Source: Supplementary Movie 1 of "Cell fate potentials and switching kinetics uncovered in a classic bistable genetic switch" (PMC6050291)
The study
The authors build a reporter system to count newly made molecules of two phage lambda regulators, CI and Cro, in single live Escherichia coli cells. Each regulator is made as a fusion to a fluorescent protein carrying a localization tag (Tsr, a membrane protein, or LacI, which binds lacO sites on a plasmid); the reporter is cut off as the protein is made.

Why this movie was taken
It is a control for the two tags. Strain XF004 makes Tsr-Venus-Ub-CI from the chromosome (Venus, shown green) and, independently, LacI-mCherry from a plasmid (shown red), overlaid on grey images of the cells. Cells are on an agarose gel pad in M9 medium, imaged as for the main time-lapse movies (there at 36.5 °C, with Venus bleached after each detection, so that its signal in a frame is from newly fluorescent molecules). It is not stated whether mCherry is bleached likewise. Single panel, 60 frames, printed clock 0 to 295 min, about 5 min per frame. Scale bar 3 µm.

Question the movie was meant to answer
Where in the cells does each tagged protein appear, and how do the two signals relate in space over time?

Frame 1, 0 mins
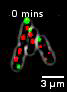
Each *E. coli* cell makes two reporters that should settle in different places. Tsr is a chemoreceptor that inserts into the inner membrane and gathers in clusters at the poles, so it carries Venus there. LacI binds lacO sites, so it holds mCherry on plasmid DNA in the cytoplasm. In the Venus fusion, ubiquitin marks the cut that frees CI, the repressor that in lambda maintains lysogeny by shutting off Cro, while Tsr-Venus stays behind as a countable record of synthesis. LacI-mCherry is made independently here, so the movie probes whether the tags stay spatially separate and whether their signals rise and fall independently. It does not test the CI-Cro switch itself.

The tags are already sorted. Tsr-Venus sits at or near one end of each cell, and at both outer ends of the long left-hand cell, whose waist suggests late division or two daughters still end to end. No Venus focus marks that waist, as expected if receptor clusters build up mainly at older poles. LacI-mCherry forms interior foci, about two per cell or future daughter, probably plasmid clusters, and weaker in the right-hand cell. The slight overlap near the middle cell's upper end may only reflect blur between close neighbours. If bleaching preceded this frame, Venus reports recent synthesis, but one frame gives no rate.

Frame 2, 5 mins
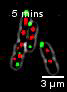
The cells are still making Tsr-Venus-Ub-CI. If Venus was bleached after the last frame, every pole that is bright again holds molecules that became fluorescent within about five minutes, so new Tsr reaches the poles fast compared with growth. In other work, new Tsr-Venus appeared first at the old pole, as if inserted at or near it, while the newer pole held a less stable cluster fed by molecules diffusing in the membrane (PMC5957405). That fits this frame: the poles marked earlier are marked again, and the middle cell now also shows a small Venus focus near its other pole, probably a few diffusing Tsr molecules captured there. A single focus doesn't show lasting cluster growth. A faint Venus spot beside a LacI focus in the lower left daughter may be Tsr not yet at a pole.

LacI-mCherry stays interior: two foci persist in the middle and right-hand cells, while the lower left daughter shows three or four smaller ones where there were two. Plasmid clusters may have split or moved through focus. The left pair remains joined at its waist, and the right-hand cell has come away from its neighbour, through growth or slippage on the pad.

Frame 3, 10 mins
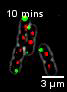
The cells keep supplying new Venus to the same poles, which fits steady Tsr-Venus-Ub-CI synthesis and delivery to established receptor clusters. Both outer ends of the joined left pair, and one end of each of the other two cells, are marked for a third time. The middle cell's opposite pole has a second, fainter focus, so it too can probably hold Tsr, though with few molecules. The lower left daughter's faint Venus spot beside LacI is gone; an unclustered molecule that was bleached or diffused away would do this.

LacI-mCherry remains interior, in paired foci in the middle and right-hand cells, but its summed signal has begun to fall, by nearly 40% in five minutes while Venus drops only about 10%. The lower left daughter again has fewer foci, one clear and two weak, so its earlier extra spots may have faded from view or moved out of focus; lasting splitting is not supported. Where the middle cell's polar Venus touches a LacI focus, that focus probably belongs to the adjoining left cell, so the tags still appear separate. Fluorescence and outlines are slightly misaligned, so small offsets from the poles aren't movement.

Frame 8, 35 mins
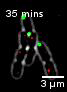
The cells lose nearly all visible LacI-mCherry while Tsr-Venus falls less and keeps returning at three of the usual poles. The LacI foci can still be made out at 20 min, but their summed signal is down to about a third by 15 min and 4% by 30, leaving faint specks and one brighter focus in the right-hand cell at 35. Venus also declines, to about a third of its 5 min level by 30 min, then begins to recover while LacI does not. Dilution by this modest growth can't account for a loss this large. Bleaching of mCherry made before imaging, faster than new mCherry is supplied, probably does most of it; lower LacI-mCherry synthesis or a focus change could add to it.

Venus varies between poles too. The right-hand pole is weak at 30 min and recovers, while the lower left pole has only now gone dark; the top pole lies partly under the printed clock, so its dip can't be read. If Venus is bleached each time, this fits uneven CI synthesis, and one dark frame doesn't show it has stopped. The middle cell's second Venus focus vanished after 20 min, so it was not a lasting cluster.

The cells elongate and the left pair's daughters show clearer waists, probably the next division starting. No Venus marks these waists, in keeping with capture at older poles.

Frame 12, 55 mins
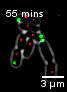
The cells bring both reporters back together, so this interval does not show them varying independently. From 45 to 55 min LacI-mCherry strengthens from specks into clear interior foci in most cells, the right-hand cell regaining only a weak one, and the summed Venus signal roughly doubles over the same ten minutes. Rising output of both proteins could do this, but so could a shared change in focus. The earlier LacI fade was therefore not bleaching alone.

Tsr-Venus returns to the lower left pole by 40 min and stays detectable, so its dark frame was a pause, low output or a focus lapse, not shutdown of CI synthesis. The top pole looks faint at 45 min, but the printed clock hides part of it.

The group is also growing and buckling, with the upper cells pushed sideways. Boundaries now cross the upper left group, probably after division, but they shift too much between frames to settle lineage. The bright Venus patch at 45 to 50 min resolves into two adjoining foci, most likely the crowded poles of the middle and right-hand cells rather than one new cluster. LacI remains separate from these poles.

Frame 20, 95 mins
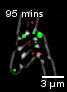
The colony is growing and reordering under crowding, while both reporters rise and fall, partly in step. Between 60 and 65 min the upper cells swing round, so the top Venus pole now sits inside the group, where cells abut. By 80 min the left-hand cells lie obliquely with new boundaries across them, probably from division plus buckling.

Between 75 and 80 min Tsr-Venus at both left poles drops by about 85%, just as LacI-mCherry loses about 70% of its summed signal. A fall in both proteins in the same five minutes points to a shared cause such as focus, at least on the left; the right-hand poles stay bright, so it was not a general loss. The upper left pole stays faint through 90 min and is bright again by 95, and the lower left pole flickers but persists. If Venus is bleached each time, pulses of CI synthesis may contribute, but this dip alone does not show them. Faint Venus at the right-hand waist at 60 and 80 min doesn't last, so that site still shows no stable capture.

LacI-mCherry is strongest at 60 min, is almost gone at 80, returns by 85 and is halved again at 95, still interior. At 95 min Venus rises as LacI falls, which is better evidence for separate supply.

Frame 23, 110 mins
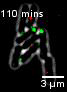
The cells raise LacI-mCherry and then lose most of it within one five-minute step. Clear interior foci return in the oblique cells and one upper cell at 100 min, a second upper cell gains one at 105, and by 110 only one upper focus stays obvious. Dilution by growth can't act that fast. Bleaching between images with an uneven supply of newly mature mCherry could, as could plasmid clusters leaving focus.

Tsr-Venus follows its own course only in part. At 100 min it falls while LacI rises, but at 110 both fall, LacI by about 85% and Venus by a third, so a shared focus change may contribute to that step. The upper left pole weakens from 95 min to almost nothing at 110, and the lower left pole goes dark, flickers back faintly and fades, but the two crowded right-hand poles stay bright. If Venus is bleached each time, new CI synthesis is continuing in those cells and may be low or paused at the left poles.

The upper cells extend and the oblique cells stay packed. The right-hand waist persists without bright Venus, so capture there remains absent.

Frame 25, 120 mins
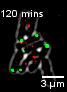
The cells regain visible Tsr-Venus at the left poles, so CI synthesis there had not shut down. By 115 min Venus returns at the upper left pole, at two neighbouring lower left ends and at an inner end of the packed oblique cells. That inner focus nearly disappears by 120, while the others persist. If bleached each time, these are newly fluorescent molecules. LacI-mCherry rises about fivefold in the same step as Venus rises about two and a half fold, though, so better focus or display scaling probably contributes, and the preceding dark frames are weak evidence for true pauses.

LacI-mCherry returns in a central cell and two lower left cells at 115. Its total holds at 120, but the foci are redistributed: the lower left ones are gone, and weaker ones lie centrally and beside the upper left Venus. That contact probably joins adjoining cells, so separation still holds.

The packed cells reorient sharply between 115 and 120. Rounded ends now fill the former wedge, and the right-hand cell's Venus-marked pole is pushed back about 1.2 µm relative to the group, mostly toward that cell's own waist. Growth alone is too slow; probably growth pressure was relieved by sudden slippage.

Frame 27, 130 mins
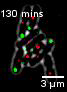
The packed cells keep reorganising as growth pushes them against neighbours that have little room to move. By 125 min the second lower left cell end has been drawn inward, leaving one cell projecting, and several small gaps open among the central cells, which suggests shorter, probably recently divided cells turning side by side. The upper pair extends outward. The right-hand cell's Venus-marked end swings outward, hinging at its long-standing waist; this probably means division there is complete or nearly so, still with no Venus at the waist.

The cells shift visible Tsr-Venus between neighbouring poles. The upper focus present at 120 and 125 min is replaced at 130 by one nearer the upper left pole, where a separate focus had already shown beside the upper one at 115, so two adjoining poles lighting in turn fit better than one moving pole. The inner left end that had almost gone dark is bright again at 125 and weak by 130. Venus strengthens at the upper left pole and dims at the right-hand one, consistent with independent CI synthesis.

LacI-mCherry appears in more cells, as scattered weak foci at 125 and two clear central ones by 130. The LacI focus that touched the upper left Venus separates from it at 125, supporting the adjoining-cell explanation.

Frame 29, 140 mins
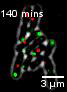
The cells make CI unevenly, in what look like separate pulses. If Venus is bleached each time, the upper left pole pauses at 135 min and resumes weakly by 140, while the lower left and right-hand poles are marked throughout. A Venus focus appears at a junction among the packed central cells at 135 and is there again at 140; a pole there may be receiving Tsr, but two frames don't show lasting capture.

The upper Venus focus lies about 1.3 µm farther out at 140 than at 130, past junctions that hardly move. A cell end would not travel that far alone, so adjoining poles lighting in turn again fits best.

LacI-mCherry persists in one central focus but is intermittent elsewhere, with upper and lower left foci clear again at 140. It again touches the upper left Venus without merging, probably from an adjoining cell. The lower left cell pushes outward by about 0.3 µm relative to the group, consistent with continued growth.

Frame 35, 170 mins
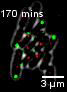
The packed cells relieve growth pressure by sliding and pushing ends outward, and Tsr-Venus keeps returning at those exposed ends. At 145 min the upper Venus focus is nearly absent while a rounded end emerges; by 150 Venus marks this end and follows it outward. The dark frame hides whether this is the same pole as before. The upper left cell's marked end slides down its neighbour, and one of the upper pair overtakes the other from 160.

The upper left, lower left and right-hand poles return in every frame at varying strength, so if Venus is bleached each time, CI synthesis continues unevenly. An end beside the projecting lower left cell is also marked in every frame from 145 to 170, more lasting than any other newly lit site so far, so a pole there probably holds a stable receptor cluster. The central focus does not last: it vanishes at 145, with only a weak signal nearby at 165.

LacI-mCherry falls at 150, rises to several clear interior foci by 155 to 160, then weakens but appears in many cells at 170. The right-hand cell's second boundary sharpens, again without bright Venus, consistent with little capture at new division sites.

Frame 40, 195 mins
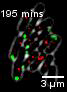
The cells now capture Tsr-Venus at more interior cell ends. One focus, in the crowded cells beside the upper left cell, returns in every frame from 180 min and is bright by 190, so here a lasting capture site is better supported than at the earlier central focus; maturing poles after division would explain it. Another, next to the upper left cell's marked pole, appears at 180 to 185 and is gone by 190. If Venus is bleached each time, these signals add to the evidence for uneven CI synthesis. The upper right end dims to a speck by 180 and is dark at 195, even as it extends outward.

The left cells slip abruptly between 190 and 195: the marked pole slides over 1 µm along its neighbour, and a notch opens above it. The former long cell has probably divided, its lower daughter yielding to growth pressure.

LacI-mCherry, still interior, now persists in some central cells from 180 to 195 but flickers elsewhere, so its supply or focus differs between cells.

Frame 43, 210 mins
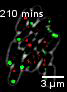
The crowded left-hand cells slide outward past their neighbours. The upper left cell's marked pole and the lower left pole move roughly 0.7 and 0.5 µm along their long axes while the nearby central end barely moves, consistent with growth pressure driving the cells toward free space. Between 200 and 205 min the packed cells behind them shift, exposing a rounded cell end.

During that shift the interior Venus foci vanish, including the one that had returned in every frame since 180. At 210 a bright focus appears beside the rounded end, within about 0.4 µm of where that one last lay, so the same cell may have paused CI synthesis or tilted out of focus for one frame; a displaced or different pole is also possible. The end beside the projecting lower left cell stays marked throughout and is among the brightest sites at 210. The upper right end, dark at 195, is marked again at 200 and 205 and fades by 210. If Venus is bleached each time, that is another pause and restart rather than shutdown.

LacI-mCherry stays interior but changes cells: strong lower central foci fade by 210, while two stand out near the rounded end, apart from its neighbouring Venus.

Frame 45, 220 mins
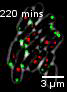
The cells now supply Tsr-Venus at several more ends along crowded edges. On the upper right side, a focus between abutting cells strengthens by 215 min and persists, while the projecting rounded end goes almost dark at 215 and is bright at 220. If Venus is bleached each time, that is another pause and restart of CI synthesis. The broad right-hand signal resolves into two close foci by 220, probably adjoining poles. The inner left focus likewise becomes a pair, with a third signal at the junction below, so abutting poles now explain the 210 min focus better than one displaced pole.

LacI-mCherry rises too, first in the lower left cell at 215, then in several central and right-hand cells at 220, still interior. Its summed signal doubles in that last step while total Venus falls slightly, and the lowest Venus pole dims as LacI in that same cell stays strong, which argues for independent supply over a shared focus change.

That lower left cell's free end shifts inward by only about 0.3 µm relative to the group, perhaps pivoting under pressure from its neighbours.

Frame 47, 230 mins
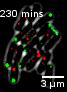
The cells keep making Tsr-Venus-Ub-CI unevenly, and Tsr now occupies a wider stretch of the crowded right-hand side. Separate foci there join by 230 min into a band about 1.6 µm long along the cell ends. That is probably longer than one cell is wide, so adjoining poles loaded together fit best, though Tsr spread along a blunt end membrane could contribute. The lowest left pole brightens while its neighbour dims at 225 and recovers. The junction beside them flares at 225 and nearly vanishes by 230. If Venus is bleached each time, opposite changes in the same frame argue against a common focus shift.

LacI-mCherry holds one steady focus in the lower left cell. The lower central foci fade at 225 and return by 230 at roughly the same sites, so the plasmid clusters probably stay put while mature mCherry supply or focus varies. The right-hand foci do not recover.

The lower left and upper right ends push slightly outward, consistent with continued growth.

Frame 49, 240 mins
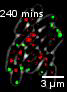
The cells raise LacI-mCherry widely while Tsr-Venus follows a different course. One upper central LacI focus brightens by 235 min; by 240 interior foci stand out in the upper left, central and left-hand cells. The lower left cell's LacI hardly changes and its Venus pole dims, so common scaling or focus cannot explain everything, though the noisier background may add to it. A rise in mature mCherry supply, differing between cells, fits best.

The right-hand Venus band splits into separate foci at 235 and 240, supporting adjoining poles over Tsr spread along one blunt membrane. Venus also strengthens at a cell end beside the projecting lower left cell, joined by another nearby at 240. The inner left pair persists, but the junction below stays dark. If Venus is bleached each time, newly fluorescent Tsr is again reaching different poles unevenly.

The group mostly shifts together, so that displacement is probably drift, not growth.

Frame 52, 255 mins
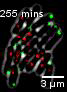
The cells keep Tsr-Venus coming at long-established poles, while newer sites come and go. The crowded right-hand poles stay marked except one that drops out at 250 min, and the outer left pole is marked in every frame. The two cell ends beside the projecting lower left cell, lit at 240, fade through 250 and are dark by 255; for one of them this ends a run of more than 90 minutes in which it was marked in nearly every frame. The inner left pair becomes one shifting signal, bright at 250 and weak at 255. If Venus is bleached each time, CI synthesis in those cells probably slowed, or these poles hold too few receptors to show steadily.

LacI-mCherry stays high across the group: its summed signal from 245 to 255 min holds at about two-thirds of the 240 peak, still nearly twice the average of 215 to 235. Only the left-hand share is short-lived, weakening or spreading out by 245 to 250 and partly recovering at 255. Lower central and upper central foci persist throughout, probably plasmid clusters. A lasting rise in mature mCherry fits this, although a changed display scale for that reporter can't be excluded.

Relative to the group, the lower left ends advance about half a micrometre, unevenly, consistent with growth pushing them into free space.

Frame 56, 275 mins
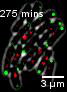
The cells keep making CI in separate pulses, judging by Tsr-Venus if it is bleached each time. The crowded right-hand poles and outer left pole return in every frame, while the lowest left pole falls to a speck by 265 min and stays weak. An end of a lower central cell lights at 270 and strengthens by 275. The inner left pair strengthens through 265 and fades at 270, while the junction below it does the reverse, losing Venus at 265 and regaining it. An end beside the projecting cell relights at 260 to 265. Some of the newer sites therefore probably pause between pulses rather than losing their receptors.

LacI-mCherry persists in the upper central and lower left cells but peaks at 260 in the lower central group. Left-hand cells show many weak spots at 270, one overlapping Venus. The overlap is gone by 275, so crossing neighbours or Tsr not yet at a pole is likelier than failed sorting.

Growth pushes both group ends outward, and the outer left and lower left cells splay about half a micrometre apart.

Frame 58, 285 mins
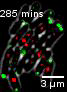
The cells keep Tsr-Venus supplied at the established poles while several newer ends go quiet. The crowded right-hand poles and the outer left pole are bright in every frame, and the lowest left pole recovers from a speck. The lower central end that lit at 270 to 275 min fades, the upper right end dims stepwise, and an end beside the projecting cell brightens at 280 and is nearly dark by 285. The inner left junction keeps its Venus, now spread more broadly but no weaker in total. If Venus is bleached each time, these opposite changes again point to uneven CI synthesis.

LacI-mCherry strengthens in the lower left cell. The main upper central focus dims at 280 min, but at 285 it is brighter than at 275, joined by further interior foci, probably plasmid clusters separating or entering focus in neighbouring cells.

The two lower left cells advance roughly half a micrometre while the central junction barely moves, consistent with growth pressure. The lower left cell carries its polar Venus and interior LacI along together, still separate.

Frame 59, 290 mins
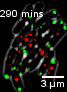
The cells step up visible Tsr-Venus at several sites while LacI-mCherry barely changes, again showing independent supply. The upper right end, dimming until 285 min, is marked brightly again, the lowest left pole strengthens, and Venus rises sharply at an end beside the notch in the lower right flank. If Venus is bleached each time, these sites have received newly fluorescent Tsr, consistent with fresh CI synthesis in several cells. Smaller spots appear among the lower left cells and at a right-hand junction, perhaps young poles or molecules not yet clustered. Display scaling could lift faint spots, but the inner junction among the upper left cells loses its Venus, so it can't explain everything.

LacI-mCherry keeps three upper central foci in nearly the same arrangement, so these are probably real plasmid clusters rather than noise. The right-hand Venus poles spread slightly apart, consistent with neighbouring cells sliding; most other displacement is shared, so probably drift.

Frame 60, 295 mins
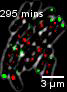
The cells move the two reporters in opposite directions: LacI-mCherry becomes visible in more cells while Tsr-Venus falls at several ends. The lower right flank end that flared at 290 min is now faint, the upper right end dims and the lowest left pole goes dark. If Venus is bleached each time, those flares were brief pulses of CI synthesis. The crowded right-hand poles and the outer left pole stay bright, and Venus appears at a junction in the left-hand cells, so a general focus loss can't explain this.

New LacI foci lie just inside the right-hand Venus poles and in central cells, though some weak spots may be noise. One of the three upper central foci fades, so even real plasmid clusters don't show in every frame.

Movement is mostly shared, probably drift. To the end, Tsr-Venus marks cell ends and LacI-mCherry cell interiors, with no fixed relation in timing; contacts, as at the left-hand junction, probably reflect crowding.

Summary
Each *E. coli* cell makes two independent reporters. Tsr inserts in the inner membrane and gathers at poles, leaving Venus there as a record of CI synthesis, while LacI holds mCherry on plasmid DNA in the cell interior. Both tags are sorted at 0 min and remain largely so at 295 min, as three outlines grow into a crowded group. Tsr-Venus returns repeatedly at established poles, with dark frames at the lower left at 35 min, upper left at 110 and upper right at 195, each followed by recovery. If Venus is bleached each time, this fits uneven, pulsed CI synthesis, though focus and weak capture may add to it, especially at 80 and 110 min, when LacI falls too. LacI-mCherry loses about 96% of its signal by 30 min, recovers by 55 to 60, dips at 80 and 110, doubles at 240 and then stays well above its earlier level, as Venus rises and falls. Growth pushes ends outward, and packed cells rearrange sharply at 115 to 120 and 190 to 195 min, probably by slipping.

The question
The movie answers the spatial part clearly where cells can be resolved. Tsr-Venus marks cell ends and LacI-mCherry the interior, as at 0, 170, 240 and 295 min, and the single-reporter movies show the same two patterns: Tsr-Venus at ends in Supplementary Movie 2 and LacI-Venus inside cells in Supplementary Movie 3. In the crowded centre, junction signals can't always be assigned to one cell. Contacts, as at 0 and 295 min, and the transient overlap at 270 probably come from neighbours or blur, but mis-sorting isn't excluded.

The temporal part is answered only partly. Until about 180 min the summed signals tend to rise and fall together from frame to frame, as at 45 to 60, 75 to 80 and 105 to 115 min, which suggests some shared cause such as focus. After that their changes are uncorrelated, with clear opposite moves at 235 to 240 and 290 to 295 min. Independence can't be measured here without per-cell traces, known mCherry bleaching and a focus control.

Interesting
First, outer, long-established poles keep regaining Venus, while the right-hand waist and many interior ends do not hold it. Older poles may carry larger receptor clusters; in other work the old Tsr pole was more stable and recovered faster after bleaching (PMC5957405). One end beside the projecting lower left cell was marked in nearly every frame from 145 to 245 min, then only intermittently, so a crowded end can also hold Tsr for long. I am moderately confident, since pole ages were not tracked and synthesis also varies. Lineage tracking with a labelled CheA or pulse-labelled Tsr would test it.

Second, LacI-mCherry foci vanish or return within five to ten minutes (105 to 115, 220 to 230 min), too fast for dilution. The first change is shared with Venus, so focus may explain part of it; the second is not. Plasmid clusters may move or disperse, or bleaching and maturation may vary. I can't choose between these. Z-stacks with an independent plasmid label, and a translation block, would separate them.

Third, cells shift abruptly after slower growth, by about 1.2 µm at 115 to 120 and 1.5 µm at 190 to 195 min relative to the group. Stored growth pressure, perhaps freed by division, could cause this. The displacement is clear relative to neighbours, but the cause is a guess. Faster imaging with a division marker, on gels of different stiffness, would test it.

